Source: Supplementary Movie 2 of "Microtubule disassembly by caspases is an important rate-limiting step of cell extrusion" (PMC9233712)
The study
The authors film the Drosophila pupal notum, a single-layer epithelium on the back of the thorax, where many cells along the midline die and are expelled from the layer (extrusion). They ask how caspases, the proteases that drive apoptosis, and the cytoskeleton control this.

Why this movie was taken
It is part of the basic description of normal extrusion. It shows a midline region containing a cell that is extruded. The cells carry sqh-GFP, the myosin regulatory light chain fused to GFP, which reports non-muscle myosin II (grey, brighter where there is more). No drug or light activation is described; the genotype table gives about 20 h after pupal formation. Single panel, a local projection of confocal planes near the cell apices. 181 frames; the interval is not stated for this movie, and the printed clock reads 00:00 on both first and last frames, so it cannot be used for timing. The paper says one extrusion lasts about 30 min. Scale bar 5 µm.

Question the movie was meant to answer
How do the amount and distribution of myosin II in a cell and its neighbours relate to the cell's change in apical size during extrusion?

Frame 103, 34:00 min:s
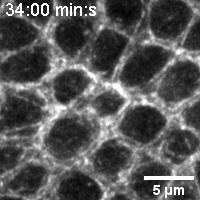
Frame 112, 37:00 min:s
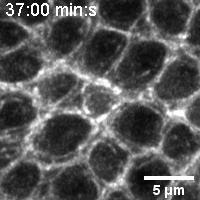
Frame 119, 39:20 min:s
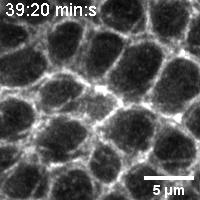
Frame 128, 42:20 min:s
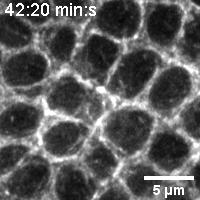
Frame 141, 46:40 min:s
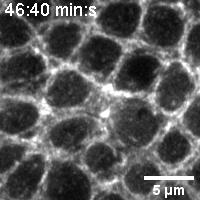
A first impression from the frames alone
Medial myosin stops clearing about five minutes before constriction stops reversing. Seen: for the first half hour the cell's Sqh-GFP webs form and thin every few minutes. From about 35:00 the apex fills with a haze that changes texture but does not clear. Persistent area loss begins near 40:00. Inference: the turnover of medial actomyosin changes, rather than pulses simply getting stronger. This could be failed disassembly, sustained Rho/ROCK activity, or a cortex compacting as a load-bearing apical network is lost. The haze could also be partly geometric, if the apex changes height or more cytoplasmic Sqh is projected. The order of events is clear in this one cell; cause is not shown.

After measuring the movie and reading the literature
Myosin haze lingers before a dying cell shrinks
In the one dying fly cell that could be followed, the motor protein myosin spread evenly over the top surface and stayed there from about five minutes before lasting shrinkage began, but an earlier, almost equally long haze in the same cell had faded.

A cell about to be expelled from the fly pupal notum shows brief brightenings of myosin on its apical surface. The first reader saw that the last one did not fade, and that it came about five minutes before lasting shrinkage. This holds in the 1 extruding cell available; the deciding tests (junction marker, raw z planes, myosin turnover, more cells) cannot be run on this file.

A disc in the cell centre sat near 45 grey levels, with transient peaks, then stepped from 46 to 78 between frames 105 and 107 (about 35:00) and did not return. The perimeter inflection, fitted in the paper's manner, is at frames 120-121, near 40:00. Outlined area was flat in between and total outlined myosin rose 12-18%, so shrinkage did not start the rise. None of 11 neighbours showed such a sustained rise, though 3 rose by about 10-12 units at the same time against 26 here, and 2 fell. Junction brightness and edge sharpness were unchanged, against simple defocus.

Several measurements weaken the reading. Of two long hazes in this cell, one (frames 73-83) lasted 11 frames, raised total myosin by a similar 18%, and cleared. A correlated-noise model gives a run of 14 frames in 11% of traces. Breakpoint fits to the myosin signal itself were unstable. The haze is an even pedestal: the lowest tenth rose as much as the mean and relative texture fell. That fits a fine cortex, but also extra cytoplasmic myosin in a three-plane maximum projection. The end of extrusion was not measured, so the haze may sit at the edge of the closure-phase accumulation the paper reports. Altered disassembly and Rho/ROCK are untested.

The paper's 15-cell medial trace shows no clear rise at onset, accumulation in the last ten minutes, and unchanged pulse durations. That speaks against a general rule in this tissue. By eye, neither the actin movie nor the Rho-sensor movie shows a lasting medial step before constriction, one cell each.

The closest precedent I opened is amnioserosa delamination, where constriction starts as a medial myosin pulse stabilises and pulsing stops. Abdominal larval cells also show persistent or diffuse apical myosin when constricting. What is left as new is the tissue and a possible lead of about five minutes, in one cell. I rate a maintained medial episode at 40%, a height or projection effect at 30%, and an ordinary pulse merging with late accumulation at 25%.

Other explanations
(1) Height or projection effect, about 30%. For: even pedestal, unchanged SD, lower relative texture, abrupt start, small rises in 3 of 11 neighbours, three-plane maximum projection chosen in local sub-windows. Against: junctions and edge gradient unchanged (176.8 to 171.3; 17.37 to 17.24), neighbour mean flat, signal lasts over 10 min. The earlier haze had dimmer, softer edges (137.8; 14.76), so it is the more suspect for focus. (2) An ordinary long pulse merging with the known late accumulation, about 25%. For: AR(1) 11%, 1 of 2 long hazes cleared, paper's pulse durations unchanged. Also, end of extrusion was not measured; if the last outlined frame (138, 45:40) were taken as closure, the haze begins about 10.5 min earlier, at the edge of the paper's 'last 10 min'. Against: precedes the fitted inflection. (3) Passive compaction by shrinkage: excluded as the start, fr 106-120, since area is constant and total rises; may add after fr 121. (4) Global brightness or bleaching: excluded, frame means 84-91. (5) Sustained Rho/ROCK or failed disassembly as cause: untested; Movie 4 gives no support by eye. About 5%.

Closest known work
PMC12402285 (opened), the nearest: amnioserosa apoptotic delamination, where 'the onset of apical constriction coincides with the stabilisation of a medial MyoII pulse, giving rise to a non-pulsatile delaminating cell'. Same: Sqh-GFP, caspase-dependent removal, pulse that persists near onset, ring later. Differs: embryonic amnioserosa, coincidence instead of a lead, z sections shown. Left as new: the tissue and a possible five-minute lead, n=1. PMC7132776 (opened): abdominal larval cells; persistent apicomedial network in constricting cells, diffuse apical Sqh in boundary cells that constrict without foci; no timing before onset. PMC9233712 (source, opened): same tissue; averages show no clear medial rise at onset. PMC4445457 (abstract only): unratcheted to ratcheted pulses in the ventral furrow. PMC4064686 (abstract only): microtubules and medial actomyosin in salivary placode.

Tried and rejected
Watershed over-split the cells and was dropped; replaced by tracked centre plus a ring fit to the bright border. That ring is smooth and follows myosin, not E-cadherin, and its left edge is ambiguous around fr 104-124, so area constancy is only as good as that. First neighbour script failed on an empty track and was rerun. Breakpoint fits to the core signal were unstable, so the step is dated from the raw trace. Core signal against constriction rate before fr 95 gave only r=0.22 with core leading by 4 frames: pulses are not shown to drive area here. Actin movie cell could not be outlined reliably, so it was judged by eye.

